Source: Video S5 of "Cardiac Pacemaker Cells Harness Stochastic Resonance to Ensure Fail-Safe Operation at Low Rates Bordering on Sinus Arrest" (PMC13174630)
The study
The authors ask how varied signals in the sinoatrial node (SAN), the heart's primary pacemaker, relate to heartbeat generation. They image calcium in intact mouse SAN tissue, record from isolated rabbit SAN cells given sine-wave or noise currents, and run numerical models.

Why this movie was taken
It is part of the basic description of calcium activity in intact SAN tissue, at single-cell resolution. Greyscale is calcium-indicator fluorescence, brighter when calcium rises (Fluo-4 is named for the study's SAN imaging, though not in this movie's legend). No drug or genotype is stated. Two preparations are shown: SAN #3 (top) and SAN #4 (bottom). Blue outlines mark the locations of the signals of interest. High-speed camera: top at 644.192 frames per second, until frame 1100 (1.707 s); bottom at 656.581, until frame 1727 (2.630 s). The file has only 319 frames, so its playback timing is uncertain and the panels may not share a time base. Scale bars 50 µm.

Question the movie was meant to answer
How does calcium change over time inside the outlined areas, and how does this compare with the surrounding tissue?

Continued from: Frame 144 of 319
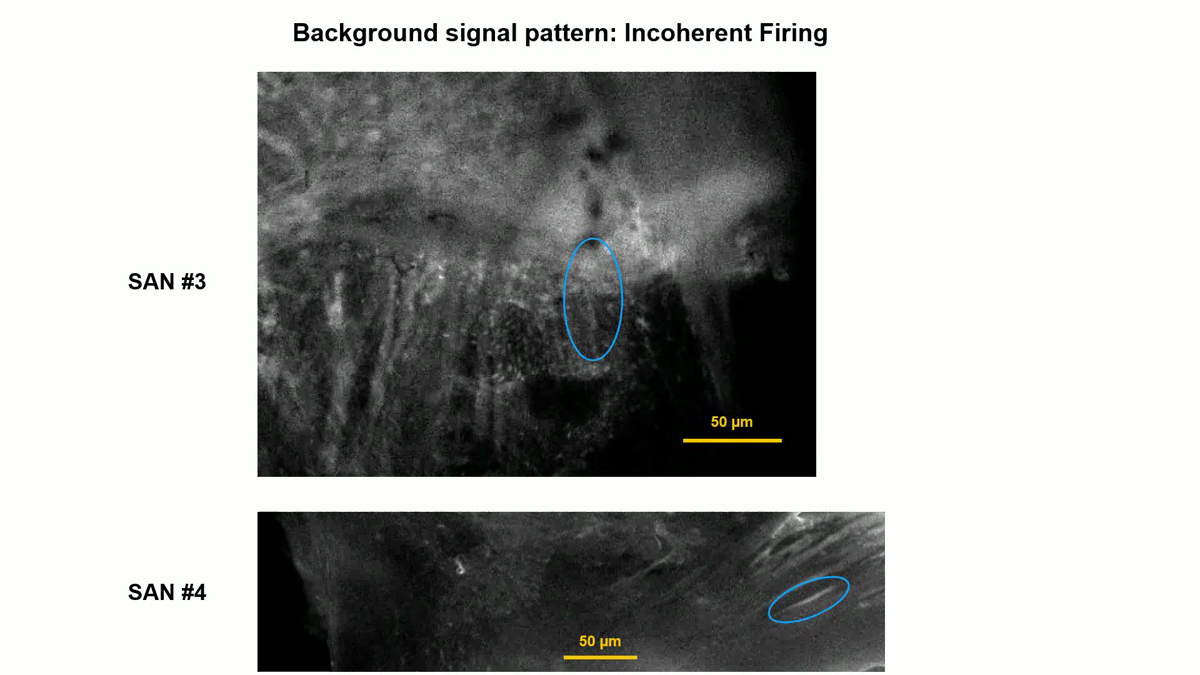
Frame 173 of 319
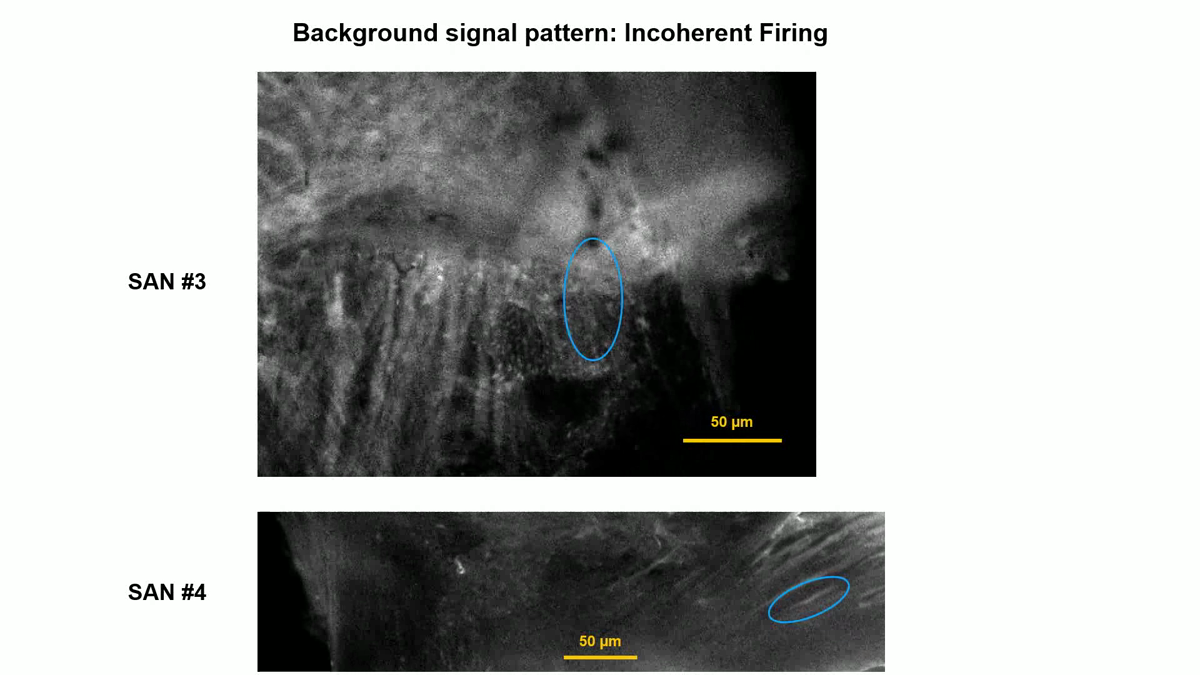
The SAN #3 cells fire a third shared calcium transient. The long parallel cells and curved bundles stay near rest for most of this interval, then brighten together in the last two frames. The three onsets are each separated by about 81 movie frames (roughly 580 ms if one pass of the file spans the recording), so this network looks regular, with action potentials repeatedly triggering ryanodine-receptor release in the same cells. One brightly loaded cell on the far flank of the long cells had not quite returned to its resting level before this onset, perhaps because its clearance is slower.

The outlined slender cell finishes its own decay early, as SERCA and sodium-calcium exchange probably clear its late release, and it shows no matching upstroke at the new onset. Whether it will follow with the same delay or skip this beat will help distinguish slow conduction from its own pacemaking.

In SAN #4, the outlined cell holds its high calcium until about frame 150 and then declines, so its signal stays above half for about 43 frames, against about 17 in the border tissue. Such a long plateau suggests prolonged release or slow clearance. The border tissue fires its third transient near frame 152, as the outlined cell starts to fall, and is itself relaxing by the end. The two are therefore clearly not synchronised.

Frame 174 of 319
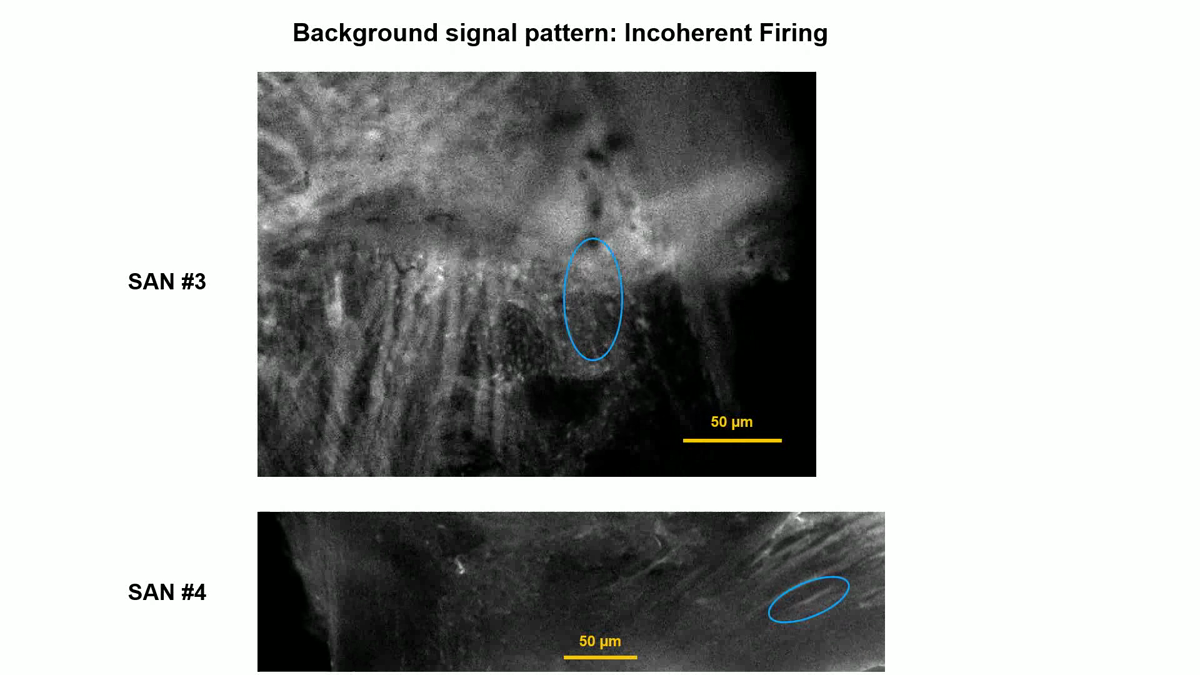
The SAN #3 cells are in the steepest part of their third calcium transient, with ryanodine-receptor release probably far outpacing SERCA and sodium-calcium exchange. Within a single movie frame (about 7 ms if one pass of the file spans the recording), the long parallel cells brighten along their visible length and separate from the dark gaps, while the curved bundles rise with them. A rise this fast in both groups again fits action potentials spreading rapidly through coupled cells. The same cells respond most strongly as in the earlier beats.

The outlined region, the speckled patch and the strands beside it creep up by a few percent, as at the start of the earlier beats. The slender cell that fired late after the second beat shows no upstroke with its neighbours. One frame is too short to tell whether it will follow late or skip this beat.

In SAN #4, the outlined cell and the border tissue both dim slightly as they continue to relax, with no new release.

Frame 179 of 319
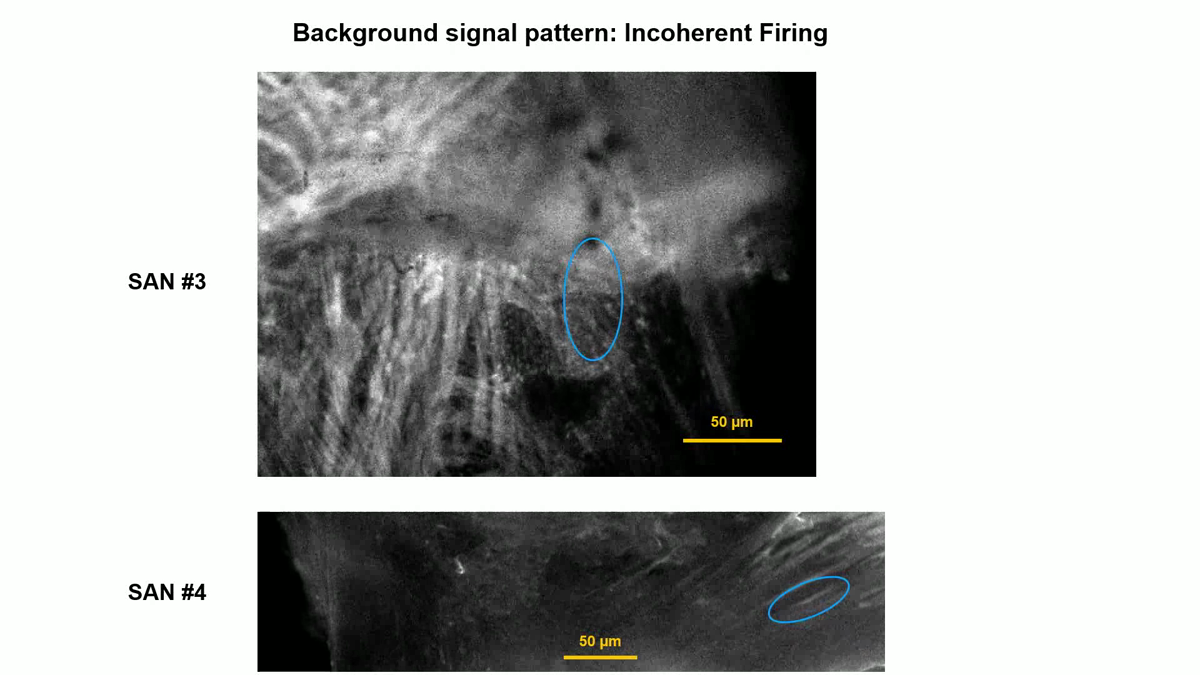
The SAN #3 cells carry their third calcium transient close to its peak, as triggered ryanodine-receptor release still outpaces SERCA and sodium-calcium exchange. The curved bundles gain most and nearly reach their maximum by the end; the long parallel cells climb with them and are slightly further from theirs. This repeats the course of the second beat. The brightly loaded cell on the far flank of the long cells departs from the pattern: it already exceeds its peak in both earlier beats, while the cells beside it do not. It may be releasing more calcium this time, on top of the small residue it carried into the beat.

The strands curving around the speckled patch and the thin long cells beyond the outline brighten about two frames after the central long cells. Within the outline, the oblique stripes appear in their usual places, and the speckled patch brightens modestly. The slender cell lies between the stripes and gains no more than its surroundings; a late response remains possible.

In SAN #4, the outlined cell keeps fading toward rest while the border tissue also relaxes.

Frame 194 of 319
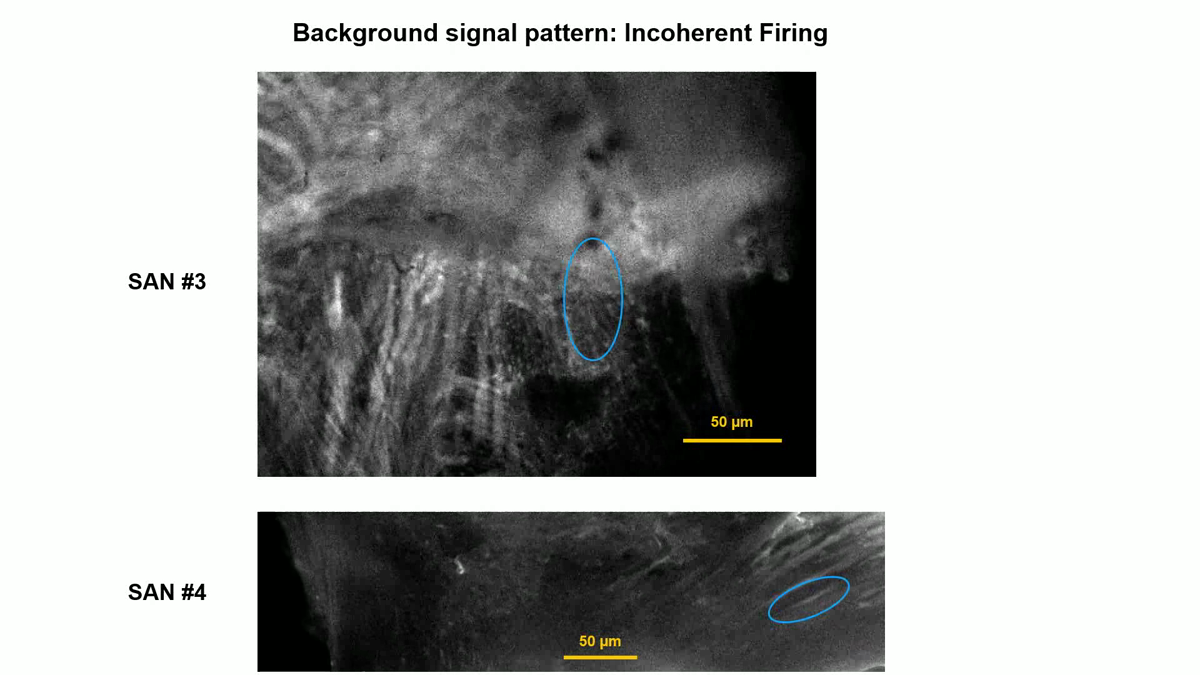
The SAN #3 cells crest their third calcium transient within the first few frames and then relax, as clearance by SERCA and sodium-calcium exchange probably overtakes ryanodine-receptor release. The curved bundles and long parallel cells fade together, and this third abrupt rise and slower fall matches the earlier beats. The brightly loaded flank cell does not follow them. It peaks well above its earlier transients and is still near that peak at the end, when the cells on either side have lost more than half of their rise. Its higher, prolonged calcium points to extra release or slow clearance in that one cell, so cell-specific behaviour is not confined to the outline.

Within the outline, the oblique stripes stay clear early on and then dim with the tissue, as in each earlier beat. The slender cell has not fired late so far. Its previous late rise came about 22 movie frames after the tissue onset, and about that many have now passed, so a delayed response is due now if conduction delay is fixed.

In SAN #4, the border tissue returns close to rest, and the outlined cell has settled slightly above its level before firing, without a new rise.

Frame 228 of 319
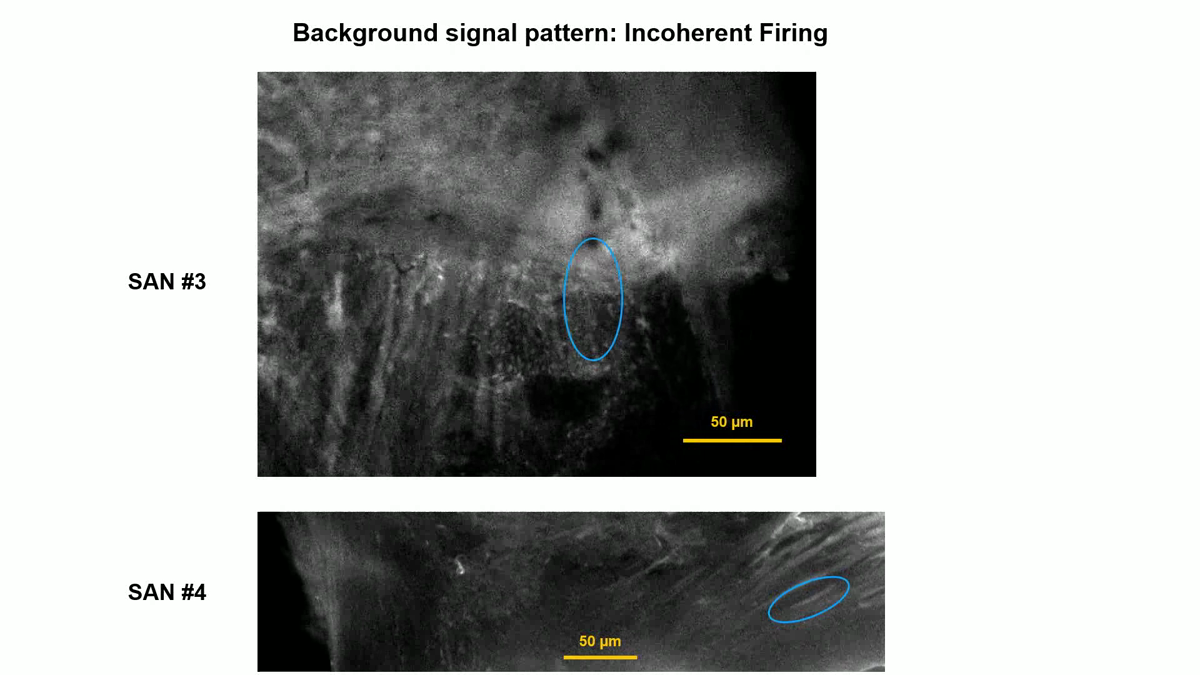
The SAN #3 cells return close to resting calcium after their third transient. SERCA and sodium-calcium exchange probably clear a shrinking load, since the long parallel cells and curved bundles lose most contrast in the first half of the interval and then change little. The brightly loaded flank cell clears far more slowly: its excess over its neighbours takes until about frame 225 to halve, and it is still above rest at the end.

The outlined slender cell shows no late rise, although about 56 movie frames have passed since the third onset, more than twice its earlier delay. It therefore apparently skipped this beat, which argues against a fixed conduction delay. It has fired visibly after the second beat but not the first or third, so every-other-beat conduction block through weak coupling or a slower rhythm of its own could explain it.

In SAN #4, the far-border tissue fires its fourth abrupt transient in the last nine frames and has just peaked at the end, about 68 frames after the third. The network rhythm is therefore steady. The outlined cell gains only a few percent with its surroundings and does not fire again.

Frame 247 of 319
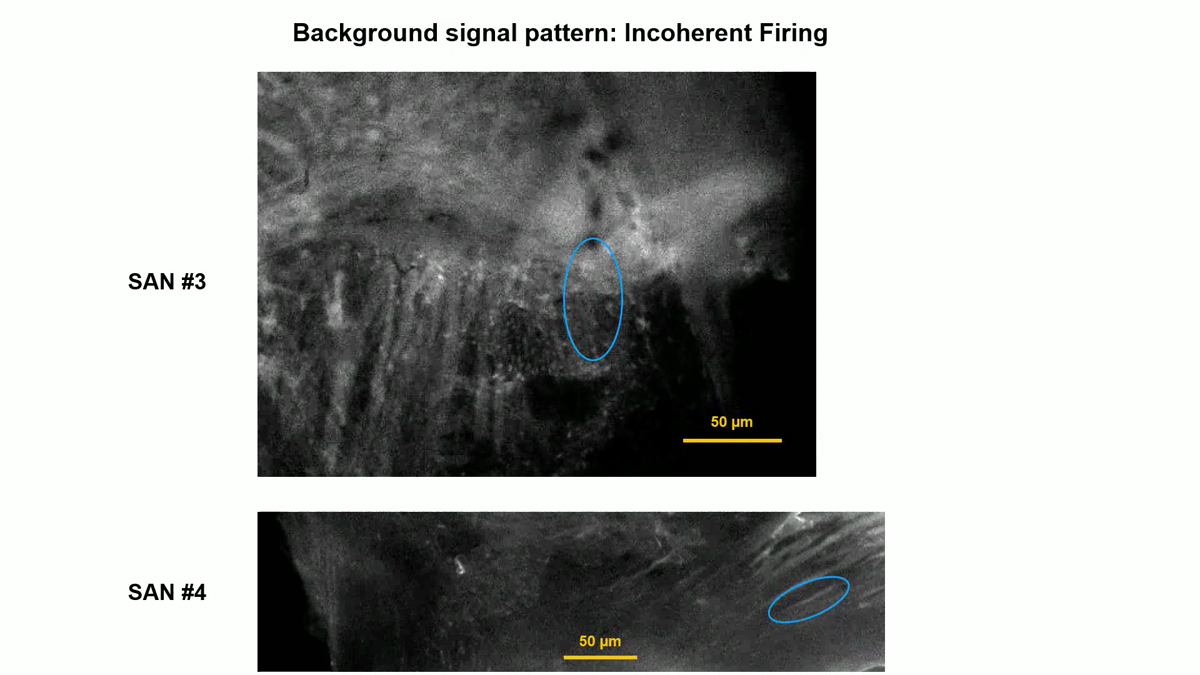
The SAN #3 cells reach the end of their recording without firing a fourth time. They stay near rest until frame 238, about 66 frames after the third onset and short of the 81-frame spacing seen so far. At frame 239 the panel starts again from its first frame, and the flank cell that was still above rest drops to its opening brightness in a single step, which is no clearance. The brightening of the long parallel cells in the last frames is therefore the first transient shown again and says nothing about a fourth beat.

The outlined slender cell stays quiet up to that point, so it produced no late response to the third beat. With three tissue beats recorded and one late firing, every-other-beat block, irregular conduction failure and a slower rhythm of its own all remain possible, and the replay cannot test them.

In SAN #4, which is still running, the far-border tissue relaxes from its fourth transient and has lost more than half of it within about 11 frames of its peak, as SERCA and sodium-calcium exchange probably clear the load. The outlined cell fades slightly with its surroundings and does not fire.

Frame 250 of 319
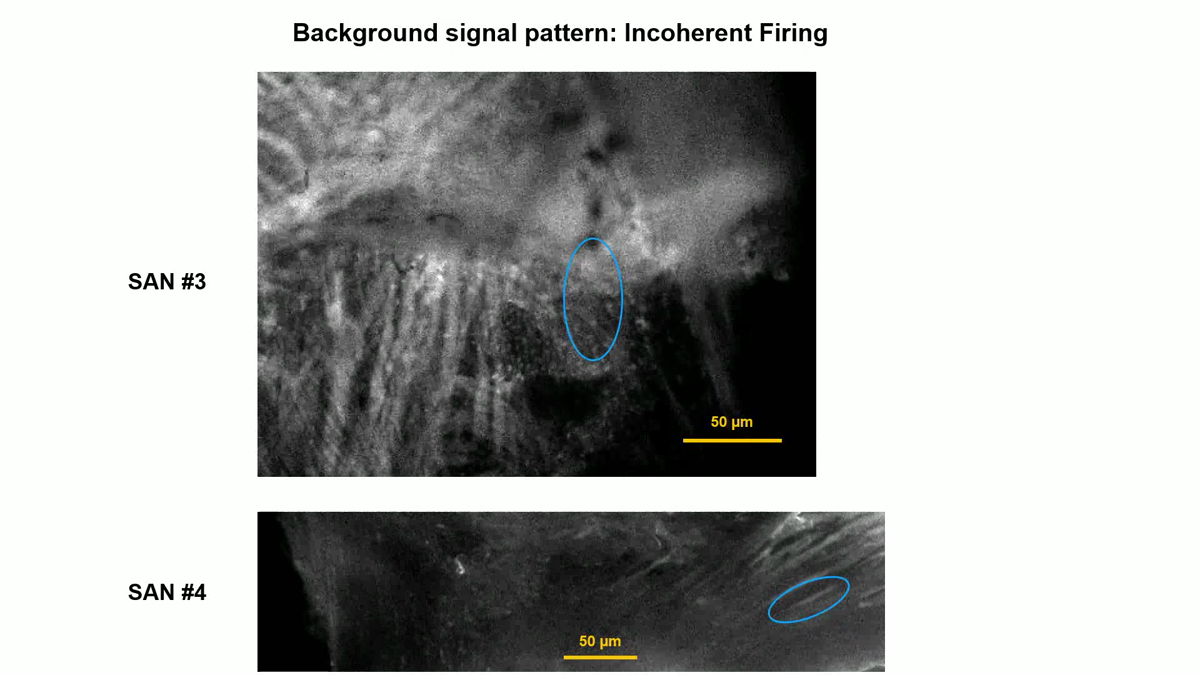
The SAN #3 cells show their first transient again, because this panel is replaying its opening. The steep rise of the long parallel cells and curved bundles is the same recorded upstroke as before. It cannot support a stable pattern of coupling or excitability, and the slender cell's silence here is only its silence in the first beat.

In SAN #4, the far-border tissue is close to the end of its relaxation from the fourth transient and dims a little further. The outlined cell and nearby fibres show no new release, so this preparation is in the quiet phase between beats.

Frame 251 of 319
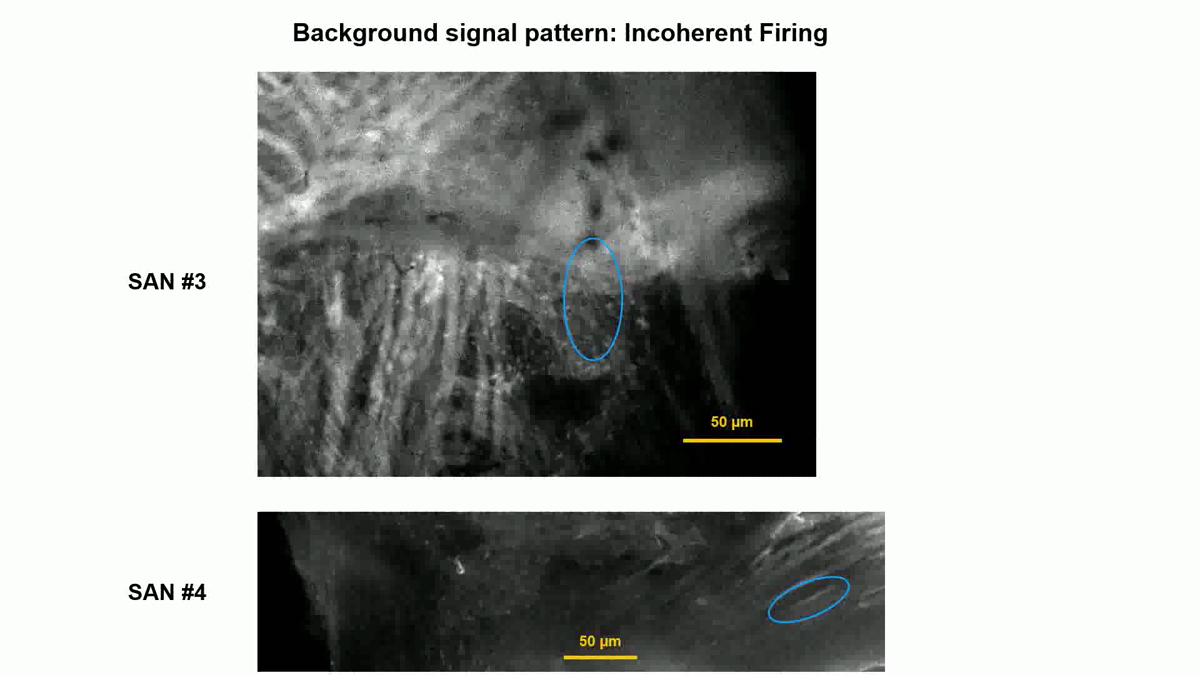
The SAN #3 panel continues to replay the first transient, so the further rise of the curved bundles and long parallel cells adds no new physiology. Image compression also changes at this frame and blurs fine texture, so the loss of the outlined region's faint stripes should not be read as falling calcium.

In SAN #4, the border tissue remains in the last part of its relaxation. The outlined cell keeps its thin streak, and neither it nor nearby fibres fire.

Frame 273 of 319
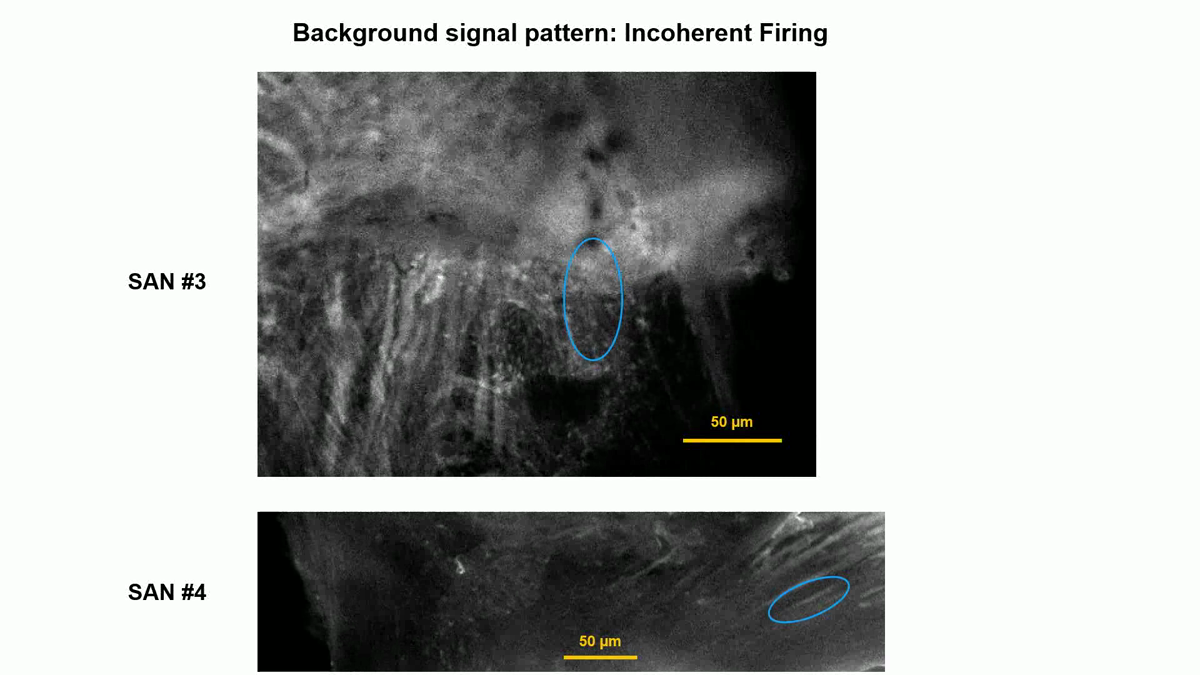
The SAN #3 panel replays the peak and decay of the first transient. The slender cell's lack of a late rise about 25 frames after this onset is the same silence already seen after the first beat, so it does not test every-other-beat block.

In SAN #4, the network sits in its quiet phase between beats. The far-border tissue settles to its resting level, as SERCA and sodium-calcium exchange probably finish clearing the fourth transient, and the outlined cell stays a thin streak without an upstroke. Some bright aligned fibres near the outlined cell drift slightly upward, too slowly for action-potential-triggered transients; slow calcium changes or a small shift of the tissue could cause it.

